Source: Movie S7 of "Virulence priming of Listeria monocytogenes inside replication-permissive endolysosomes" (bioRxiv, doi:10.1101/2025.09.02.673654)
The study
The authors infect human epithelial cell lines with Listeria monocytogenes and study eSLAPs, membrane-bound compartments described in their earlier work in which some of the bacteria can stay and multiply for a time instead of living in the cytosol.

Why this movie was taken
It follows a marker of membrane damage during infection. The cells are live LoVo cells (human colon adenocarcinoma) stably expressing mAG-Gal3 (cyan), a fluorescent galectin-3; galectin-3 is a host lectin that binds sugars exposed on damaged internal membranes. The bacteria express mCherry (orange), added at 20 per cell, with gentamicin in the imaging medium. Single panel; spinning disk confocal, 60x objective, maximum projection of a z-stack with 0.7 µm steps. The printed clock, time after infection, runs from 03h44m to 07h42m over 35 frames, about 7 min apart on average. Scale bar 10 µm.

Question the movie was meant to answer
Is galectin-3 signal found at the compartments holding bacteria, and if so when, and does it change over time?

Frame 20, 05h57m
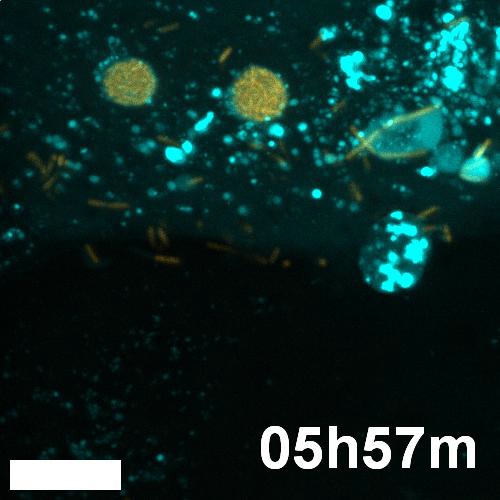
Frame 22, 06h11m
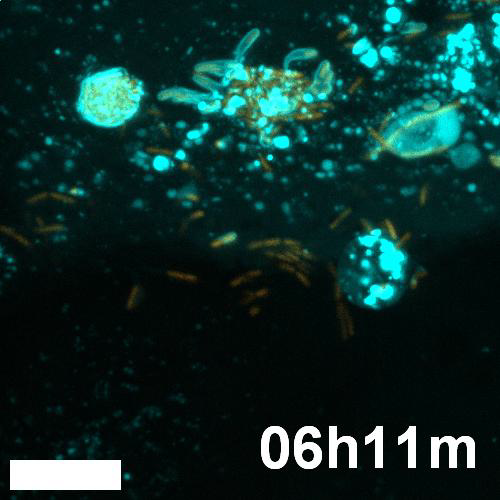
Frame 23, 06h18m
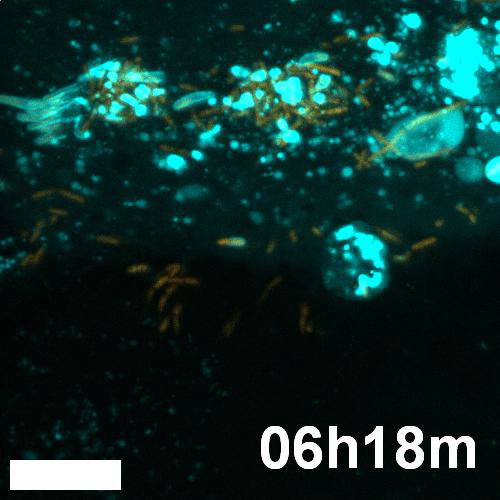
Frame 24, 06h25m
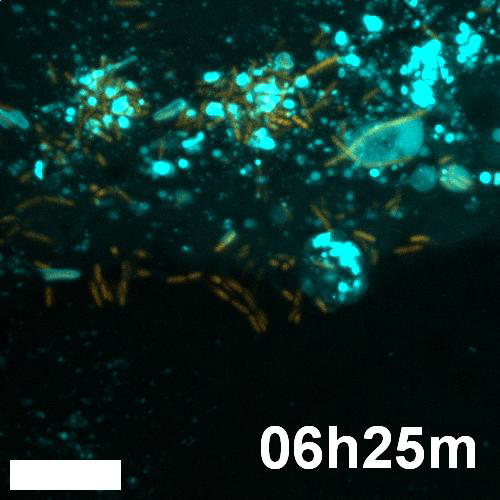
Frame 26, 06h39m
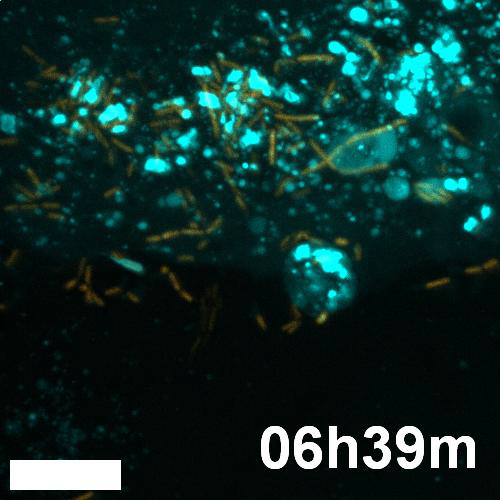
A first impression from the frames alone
Rupturing eSLAPs give off long galectin-3-positive sheaths, some wrapped around rods. Seen: at 06h11m rounded, finger-like sheaths several µm long radiate from one compartment, some enclosing mCherry rods. At 06h18m a sheaf more than 7 µm long streams from the other. Most are gone within one or two frames, leaving clumps and bare rods. Inference: bacteria may push or drag perforated membrane outward as tubes before shedding it, unlike simple collapse of the vacuole. Whether actin drives this is unknown, and stepped parallel strands may be fewer moving sheaths caught in successive z-planes.

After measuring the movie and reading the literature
Bursting Listeria compartments draw out galectin-marked, bacterium-filled fingers
In three of six openings seen in two movies, the galectin-marked wall of a compartment full of bacteria was briefly drawn out into fingers or sheets several micrometres long, some with bacteria inside, before only clumps remained; what drives this is untested.

Listeria growing inside an eSLAP must eventually leave through its membrane. The paper measures how much galectin gathers when that happens; the movie also shows what shape the damaged membrane takes. What drives the shape could not be tested: no movie combines galectin with actin, and none lacks ActA or actin.

In frames 20-21 both large compartments are smooth. At frame 22 the right one has opened and about six fingers stand out, 3.2-5.5 µm long (hand-traced). Of five sheaths profiled, all contain mCherry, two show clear double rims, one weak rims, and two none. The left compartment is still compact while its galectin signal has tripled; one frame later a sheaf up to 8 µm long extends from it. Most sheaths are gone by frames 24-25. I do not trust the strand number in the sheaf, because moving rods are smeared in this projection.

Across the two galectin movies I saw six openings. Three gave fingers, a sheaf or a sheet over rods, including one in S8 with galectin-8, where a lectin-positive flag later lies roughly 10 µm away on threads. Two small ones gave only saturated sheets or spikes. One, early in S8, showed a clump and no finger. So the form repeats but is not shown to be general.

Permeability seems to come before loss of shape: the galectin flash precedes it at two of four S7 openings, and in S14 a cytosolic cell-wall probe lights both compartments while still packed or nearly so.

The best reading is that the perforated limiting membrane is drawn over departing bacteria and shed. Whether bacteria push it with actin is open. Actin surrounds the cluster in the dispersal frame of S14 and Fig 6C, but rods already outside carry little, and the opening compartment in S12 shows no obvious actin. Passive draping or host motors would do as well; motors are documented for Shigella remnants, the nearest known work.

The authors printed these frames in Fig 2A and 2C but neither mark nor describe the fingers. My searches found no account of a multi-bacterial Listeria vacuole opening this way. It is a real, once-repeated, undescribed shape: a new case of a known kind. Imaging galectin with actin every few seconds, with and without ActA, would settle the cause.

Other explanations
1. Passive tearing and draping of the membrane over spreading rods: about 30%. For: sheets as well as fingers, later clumps, no obvious actin in S12. Against: S8 flag far from the cluster with threads. Untested. 
2. Host motors pull the membrane, as dynein does in Shigella: about 20%. For: one-sided sheaf and threads. Against: rods lie inside the sheaths. Untested; no microtubule marker. 
3. Galectin on the bacterial surface or debris: about 10%. For: 2 of 5 profiles have no separate rims. Against: rims in 2 of 5, sheaths longer and wider than the rods, and most released rods have no galectin. 
4. Acquisition artefact (z-plane copies of moving sheaths): about 5% for the finding as a whole, since frame-22 fingers point different ways; about 40% as a contributor to strand number in frame 23.

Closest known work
Nearest opened: PMC10844605 (passages): Shigella vacuole remnants marked with galectin-3 loosen, fragment and are carried along microtubules by dynein. Same: live galectin-marked uncoating. Left as new: a large multi-bacterial Listeria vacuole whose membrane is drawn out over the leaving bacteria. 
PMC7580998 (passages): same group and compartment; membranes 'eventually disrupted and bacteria dispersed', YFP-CBD only at rupture; no sheath shape in the passages read. 
PMC12421892 (passages): Listeria cell-to-cell protrusions and remnants; membrane-wrapped rods, but plasma membrane. 
PMC7416114 (search listing only, not opened): breakage of enterobacterial vacuoles. 
Paz 2010 (cited within a check, not read): galectin-3 labels vacuole remnants.

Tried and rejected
Automatic counting of elongated Gal3 objects: missed obvious fingers and picked up vesicles, also before rupture; it neither supports nor excludes the finding. Automatic centre tracking jumped between eSLAPs; replaced by segmentation. Strand counting in the sheaf: motion copies not excluded. Actin rise in S14 frame 55 from unmixing (44 to 84): rejected as likely EYFP crosstalk, since the separate actin panel of Fig 6C at 06h45m shows no clear actin; the frame-56 value (102) has the same crosstalk, so Fig 6C at 06h47m carries the point. Single Gal3-coated rods lower in S7 (frames 21-27): detached sheaths or cell-to-cell spread vacuoles, untraceable at 7 min and not counted; some appear at frame 21, before the big eSLAPs open, so those cannot come from them.

